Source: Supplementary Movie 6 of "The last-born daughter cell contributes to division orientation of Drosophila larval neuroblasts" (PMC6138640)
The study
Neuroblasts are stem cells of the fly larval brain that divide repeatedly, each time producing a smaller daughter called a ganglion mother cell (GMC). The authors film cultured whole brains, destroy single cells with a two-photon laser, and measure the division axis from one cell cycle to the next.

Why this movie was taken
It is an example of a control ablation, in which the laser destroys a cell touching the neuroblast but away from its last-born GMC. It allows for effects of laser damage, debris and cell deformation. Worniu-GAL4 drives PH::GFP, a membrane marker, shown in grey in a single panel. According to the movie description, a red lightning symbol marks the ablation and arrows drawn by the authors mark the division axis. The printed clock is hh:mm:ss and runs from 00:00:00 to 01:08:16; the methods give one stack every 210 s for ablation experiments. Scale bar 5 µm.

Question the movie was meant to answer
After a neighbouring cell other than the last-born GMC is destroyed, how does the neuroblast's next division axis compare with its previous one?

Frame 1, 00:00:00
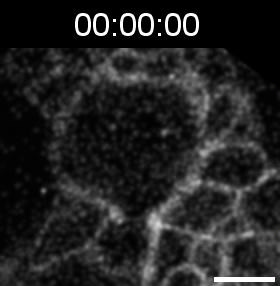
The large cell is a neuroblast, about 12 µm across, and the compartments of roughly 4-6 µm packed against one flank are probably its GMCs and other lineage progeny. Worniu-GAL4 drives PH::GFP in the neuroblast, and the progeny inherit it; the probe binds plasma-membrane phosphoinositides, so it outlines cells but shows neither spindle nor polarity proteins. In fly neuroblasts generally, the apical Par complex and Pins/Mud anchor the spindle, while fate determinants gather basally and pass into the small GMC. Successive divisions usually keep a similar axis, so new GMCs are added near older ones. What carries that orientation through interphase, when much of the polarity is dismantled, is the issue here. Destroying a neighbour other than the last-born GMC tests whether laser damage, debris or lost contact alone can turn the axis.

No ablation or axis mark is present yet. The neuroblast narrows toward a small cell at its lower end, and two bright membrane nodes flank a gap of about 2-3 µm crossed by only faint signal. This may be a cytokinetic furrow with a GMC being born, which would set the reference axis, but a single optical view could equally show an interphase cell squeezed between neighbours. Later frames must decide.

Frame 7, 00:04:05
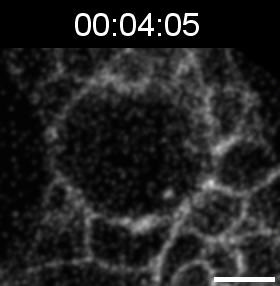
The neuroblast has finished closing off its new GMC, which settles the earlier doubt: the gap was a cytokinetic furrow, not an interphase cell squeezed by neighbours. The authors' arrow runs from the neuroblast through that gap into the small cell, giving the reference axis for the next division. Four minutes later, continuous membrane spans the former opening, with a thickened PH::GFP patch about 2 µm long near its middle. In such divisions an actomyosin ring draws the membrane inward, so the patch is probably the folded membrane around the midbody. The outline cannot show whether final abscission has occurred.

The neuroblast's tapered end has broadened into a rounded base, while the GMC, about 6 µm wide, lies flattened against it. This probably reflects relaxation of furrow tension and spreading of the new contact, although some tissue drift or focus change may contribute. No ablation has been marked yet, so the last-born GMC is identified before the perturbation.

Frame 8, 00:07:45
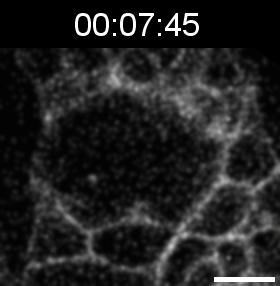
The neuroblast is leaving its rounded mitotic shape and spreading against its neighbours as it enters interphase. Its section has widened from about 13 to nearly 16 µm with little change in height, and its flank lies flush along an older neighbour, probably earlier progeny. That straight contact has lengthened from about 4 to between 5 and 6 µm. Falling cortical tension after mitosis, which lets adhesion flatten contacts, would probably produce this, although a focal shift could account for part of the widening.

The new GMC keeps its place at the division site, and its interface now bows gently into the neuroblast. The thick PH::GFP patch there has become a smaller knot with a faint tuft on the neuroblast side. In undisturbed neuroblasts filmed with the same probe (the paper's Movies 1 and 8), membrane extensions grow from this interface into the neuroblast side during interphase, so the tuft is probably the start of such extensions, perhaps around a midbody remnant. It still marks the last division site; PH::GFP cannot show abscission. No ablation is marked yet, so these changes belong to normal mitotic exit, not laser damage.

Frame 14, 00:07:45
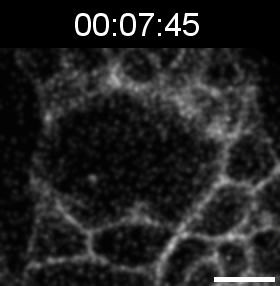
No time passes on the clock and no cell changes, so the movie is pausing on the last state before the laser strike. The authors' ablation mark appears briefly here, placing the strike soon after the neuroblast's mitotic exit, before its next division.

The mark's tip falls on the wall between two older neighbours along the neuroblast's flank, roughly 9 µm from the midbody-like knot. The target is probably the one with the long straight contact, though the cell beyond it also touches the neuroblast, and damage in later frames should tell which.

Two-photon absorption is confined mostly to the focus, so the pulse should kill one cell and spare the last-born GMC and its interface. Both are intact here, but this image predates any damage. If the likely target dies, the neuroblast loses a broad lateral contact, while the GMC, which meets that cell only near a corner, may shift slightly.

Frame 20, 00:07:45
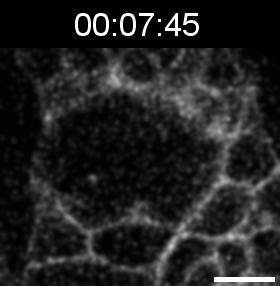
The system has not changed: the clock is still at 00:07:45, and the neuroblast, its last-born GMC and the older flank neighbours keep the same outlines. The ablation mark flashes again at the same wall between two of those neighbours, so it adds nothing to which of them is the target. Both still have continuous PH::GFP outlines, with no blebbing, collapse or debris, so this is still the state before visible damage, and the repeat cannot be read as cells resisting the laser.

It does fix the baseline. The neuroblast has a broad lateral contact with the likely target and a separate basal contact with the last-born GMC, where the midbody-like knot remains. Later loss of the first with the second preserved would confirm that the control spared the GMC interface.

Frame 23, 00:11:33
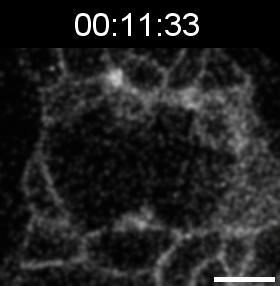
The targeted flank has lost its cellular organisation: within one imaging interval, the walls of both older neighbours beside the mark give way to diffuse, grainy PH::GFP over roughly 6 by 7 µm. The laser probably ruptured at least one cell, leaving membrane fragments and released probe, as also happens within seconds when another neighbour is ablated in the paper's Movie 3. My expectation of a single casualty is now uncertain, since the second neighbour may be dead, displaced or hidden by debris.

The neuroblast's border with the damaged area dissolves into this haze, so the movie cannot show whether the cell bulges into it; its dark interior reaches up to about 1 µm farther that way, but its opposite border has moved the same way by nearly as much. Its interior stays dark and its other borders persist, arguing against gross rupture.

The last-born GMC keeps its outline and basal contact, so the control spares that interface. The membrane patch there is now about 3 µm broad with small projections on the neuroblast side, as expected if interface extensions are growing. Sharper walls and a newly visible narrow compartment on the opposite side suggest that a focal or tissue shift contributes.

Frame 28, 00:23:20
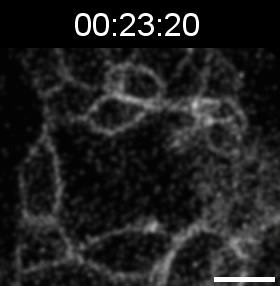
The neuroblast remains in interphase beside the injury, with no rounding or furrow, while its surroundings are remodelled or drift through focus. The damaged flank still holds grainy PH::GFP, but it has dimmed by about a fifth since 00:11:33 while the whole field dimmed by less than a tenth, so debris is probably dispersing or being cleared rather than only bleaching. At the edge of that flank, a closed ring became clear by 00:15:03 at about 4 µm and is now nearer 3 µm. It may be a shrinking corpse or membrane fragment, or a surviving neighbour, so the number of cells killed remains unsettled. The cell beside the GMC now domes toward the debris, probably filling space the lost cell held.

Opposite the GMC, a cell about 5 µm wide gradually resolves and indents the neuroblast, and the narrow side compartment widens. Together these suggest a shift in optical section, so the neuroblast's smaller profile need not mean volume loss.

The last-born GMC remains attached, its interface bowed into the neuroblast. The tufted membrane there narrows from about 3 µm to a knot of about 1 µm, which now lies nearer the GMC's corner on the injured side. The extensions may have retracted or simply left the optical section.

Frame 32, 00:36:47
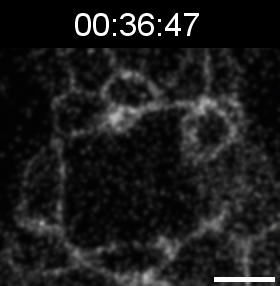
The neuroblast is still in interphase about 29 minutes after the strike, but it is gaining ground against its neighbours. Its basal interface, which had bowed into it, flattens and moves outward mainly after 00:28:46, leaving the last-born GMC as a sliver about 2 µm thick instead of nearly 4 µm. The neuroblast may be regrowing or stiffening ahead of mitosis, but straight sides and corners show that it has not rounded, and a focal shift could also thin the GMC.

On the opposite side, the cell that indented the neuroblast narrows, turns grainy and ends as a compact PH::GFP clump about 2 µm across. It may be leaving the optical section, so that its membrane is seen face-on, or it may be collapsing.

The ring in the damaged flank persists at about 4 µm, so the shrinking-corpse idea is weakened; a surviving neighbour or a stable membrane vesicle fits better. The GMC contact persists, its membrane knot now broader and near the GMC's corner.

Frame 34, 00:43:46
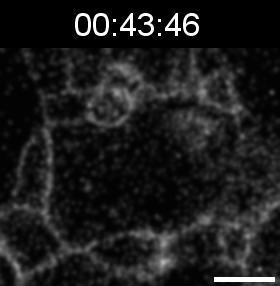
The neuroblast is still in interphase about 36 minutes after the strike, attached to its last-born GMC, with no rounding or furrow to reveal the next division axis. Its main change is on the injured side: by 00:40:16 the ring is gone and the dark interior reaches about 3 µm farther, to a faint curved border, so the section widens from about 13.5 to nearly 16 µm. The neuroblast is probably spreading into the damaged space, although a changed optical section could also reveal it. A diffuse patch inside that border is probably a neighbour's membrane cut face-on. By 00:43:46 the border is hazy again.

The GMC has thickened again from about 2 to 3 µm and bows back into the neuroblast, so the outward push I described at 00:36:47 was probably mostly a change of optical section. Thickened membrane persists at the GMC's corner; it may be the interface extensions gathered there, but it no longer marks the middle of the interface.

Opposite the GMC, the PH::GFP clump gives way by 00:40:16 to a closed, lens-shaped profile, then to a round one about 3.5 µm across with internal grains. That argues against simple collapse: the clump was probably membrane cut face-on, although a rounding, dying cell remains possible.

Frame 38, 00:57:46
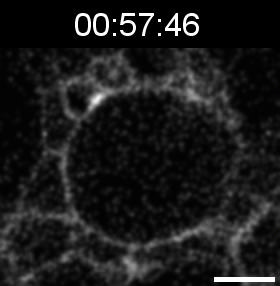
The neuroblast spreads further toward the injury and then rounds up, almost certainly for mitosis, about 50 minutes after the strike. At 00:47:16 it reaches about 17 µm long, its dark interior filling the space beside the debris, with its long axis pointing toward the injured flank. It stays elongated until 00:50:46, its corners smooth by 00:54:16, and by 00:57:46 it is nearly circular, about 14 by 13 µm. The side away from the injury then pulls in by more than 1 µm. The basal side, earlier indented by the last-born GMC, now bulges outward; that daughter is still about 3 µm thick at 00:54:16 but becomes a thin, poorly resolved profile. This change reaches every side, so a focal shift alone is unlikely. Rising cortical actomyosin tension and internal pressure probably drive it, as in other mitotic cells.

The tufted membrane at the GMC interface is smoothed out as the cell rounds, as in the paper's undisturbed Movie 8. The border beside the injury is traceable again, though faint, so the cortex rounds despite the lost neighbour. Opposite the GMC, the small round cell keeps a closed outline, making cell death less likely. A bright PH::GFP patch there ends against the neuroblast, perhaps as folded or overlapping membrane; it is no polarity marker. No furrow yet reveals the axis.

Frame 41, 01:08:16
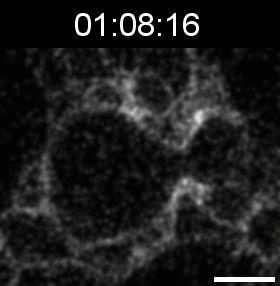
The neuroblast is dividing asymmetrically, about 68 minutes after the previous furrow and an hour after the strike, so the injury did not block the next division. It stays round through 01:04:46, then within one 3.5-minute interval elongates to about 16 µm and furrows from both sides, leaving a 2-2.5 µm opening. This confirms that the earlier rounding was mitotic. An actomyosin ring probably drives the ingression, and PH::GFP is bright where membrane folds into the cleft against neighbours. The presumptive GMC, about 5 µm deep along the axis, is still joined to a neuroblast about 11 µm across.

The new GMC forms toward the injured flank, not over the last-born GMC, which could be followed at the basal side until 00:54:16 and is now poorly resolved. A line from the neuroblast's centre through the opening lies roughly 90° from the same line at the first furrow, so the axis has turned strongly in this plane. It lies close to the long axis the cell had in interphase, but the cell was nearly circular (axis ratio 1.04) at 01:04:46, so shape at that time gave little guidance. Reduced resistance at the injury could contribute, or polarity may have reformed at a new site; PH::GFP shows neither. Only a 3D measurement across many controls could judge the cause.

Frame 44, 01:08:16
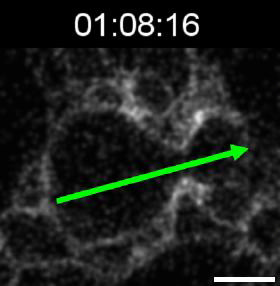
No biological time passes here: the clock stays at 01:08:16, and the neuroblast and presumptive GMC remain joined through the same 2-2.5 µm furrow opening. The authors' arrow now records the second division axis. It runs from the neuroblast's far cortex through the opening into the GMC, within about 20° of perpendicular to a line joining the two furrow tips. Fly neuroblasts place their furrow with both a spindle-dependent and a cortical polarity-dependent pathway (PMC4544045), so the spindle and polarity axis probably lay near this line, although PH::GFP shows neither.

The arrow supports my reading that the new GMC is being added toward the injured flank, off the reference direction through the last-born GMC. In this plane the two arrows differ by about 108°, but the true angle needs 3D coordinates, and tissue rotation or drift could contribute. An altered axis here would not by itself implicate the lost neighbour: in the paper's other control (Movie 4), where a lateral neighbour is also ablated, the drawn axes differ by only about 4°. Normal cycle-to-cycle variation, laser damage and cell deformation remain possible, which is why the control's spread of angles matters.

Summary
A fly neuroblast renews itself by dividing unequally. Its polarised cortex orients the spindle, and each division leaves a small GMC attached basally. PH::GFP shows membranes only, so spindle and polarity are inferred. At 00:00:00 a furrow 2-3 µm wide joined the neuroblast to its new GMC. It had closed by 00:04:05, leaving a thickened membrane patch, and by 00:07:45 the neuroblast had spread against its neighbours. The laser struck soon after. By 00:11:33 the walls of older neighbours on one flank had become grainy debris, with at least one cell probably ruptured, while the last-born GMC kept its outline and contact. The neuroblast stayed in interphase. From 00:40:16 its section extended into the damaged space, reaching about 17 µm at 00:47:16, partly perhaps through a focal shift. The GMC was still attached at 00:54:16. The neuroblast rounded between 00:54:16 and 00:57:46, probably through rising cortical tension. By 01:08:16 it was furrowing again, about 68 minutes after the first furrow, producing a new small daughter toward the injured flank. The two other ablated neuroblasts shown (Movies 4 and 5) took about 89 and 66 minutes, so there is no sign of delay here.

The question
In this neuroblast the next division axis differs strongly from the previous one. The furrow and first arrow, both at 00:00:00, point toward the last-born GMC; the arrow at 01:08:16 points toward the injured flank. The arrows differ by about 108° in this plane, and lines from cell centre to furrow by about 90°. The GMC stayed at the basal side until 00:54:16, so tissue rotation in the plane before then is unlikely to explain most of the turn; rotation during rounding is harder to exclude. The authors present this as a control that ended in high misalignment, so it is not a typical case: in their other control (Movie 4) the arrows differ by about 4°. Ablating a lateral neighbour therefore does not always turn the axis. The 3D angle is unmeasured, and one control cannot separate normal variation from injury effects, nor show what losing the last-born GMC would do.

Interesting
First, the new GMC emerges toward the damaged flank, along the direction in which the interphase cell was elongated at 00:47:16-00:54:16 (within a few degrees). Lost contact, lower resistance, debris or interphase shape might bias the axis, or this may be chance. The cell was nearly circular at 01:04:46, and it was already somewhat elongated across the first division axis before the strike, so I have low confidence in a causal link. Ablating neighbours at different positions, with sham exposures and 3D axis measurements, would test it.

Second, tufted membrane grows at the last-born GMC's interface, about 3 µm broad at 00:11:33, varies with time and optical section, and is gone once the cell rounds. It resembles the plasma membrane extensions the authors show there in undisturbed neuroblasts (Movie 8). It survived this ablation, yet the next axis does not point to that interface, so its presence through interphase was not sufficient to fix orientation here. I am fairly sure of the tuft, less of its identity. Imaging Cindr or a midbody marker with Baz or Pins would show where polarity reforms relative to it.

Third, the neuroblast rounds at 00:57:46 although its injured side lacks a clear neighbour. Its own cortex may suffice for rounding. I am fairly sure of the rounding, but not of the mechanism; myosin imaging and cortical laser cuts on both flanks would test it.

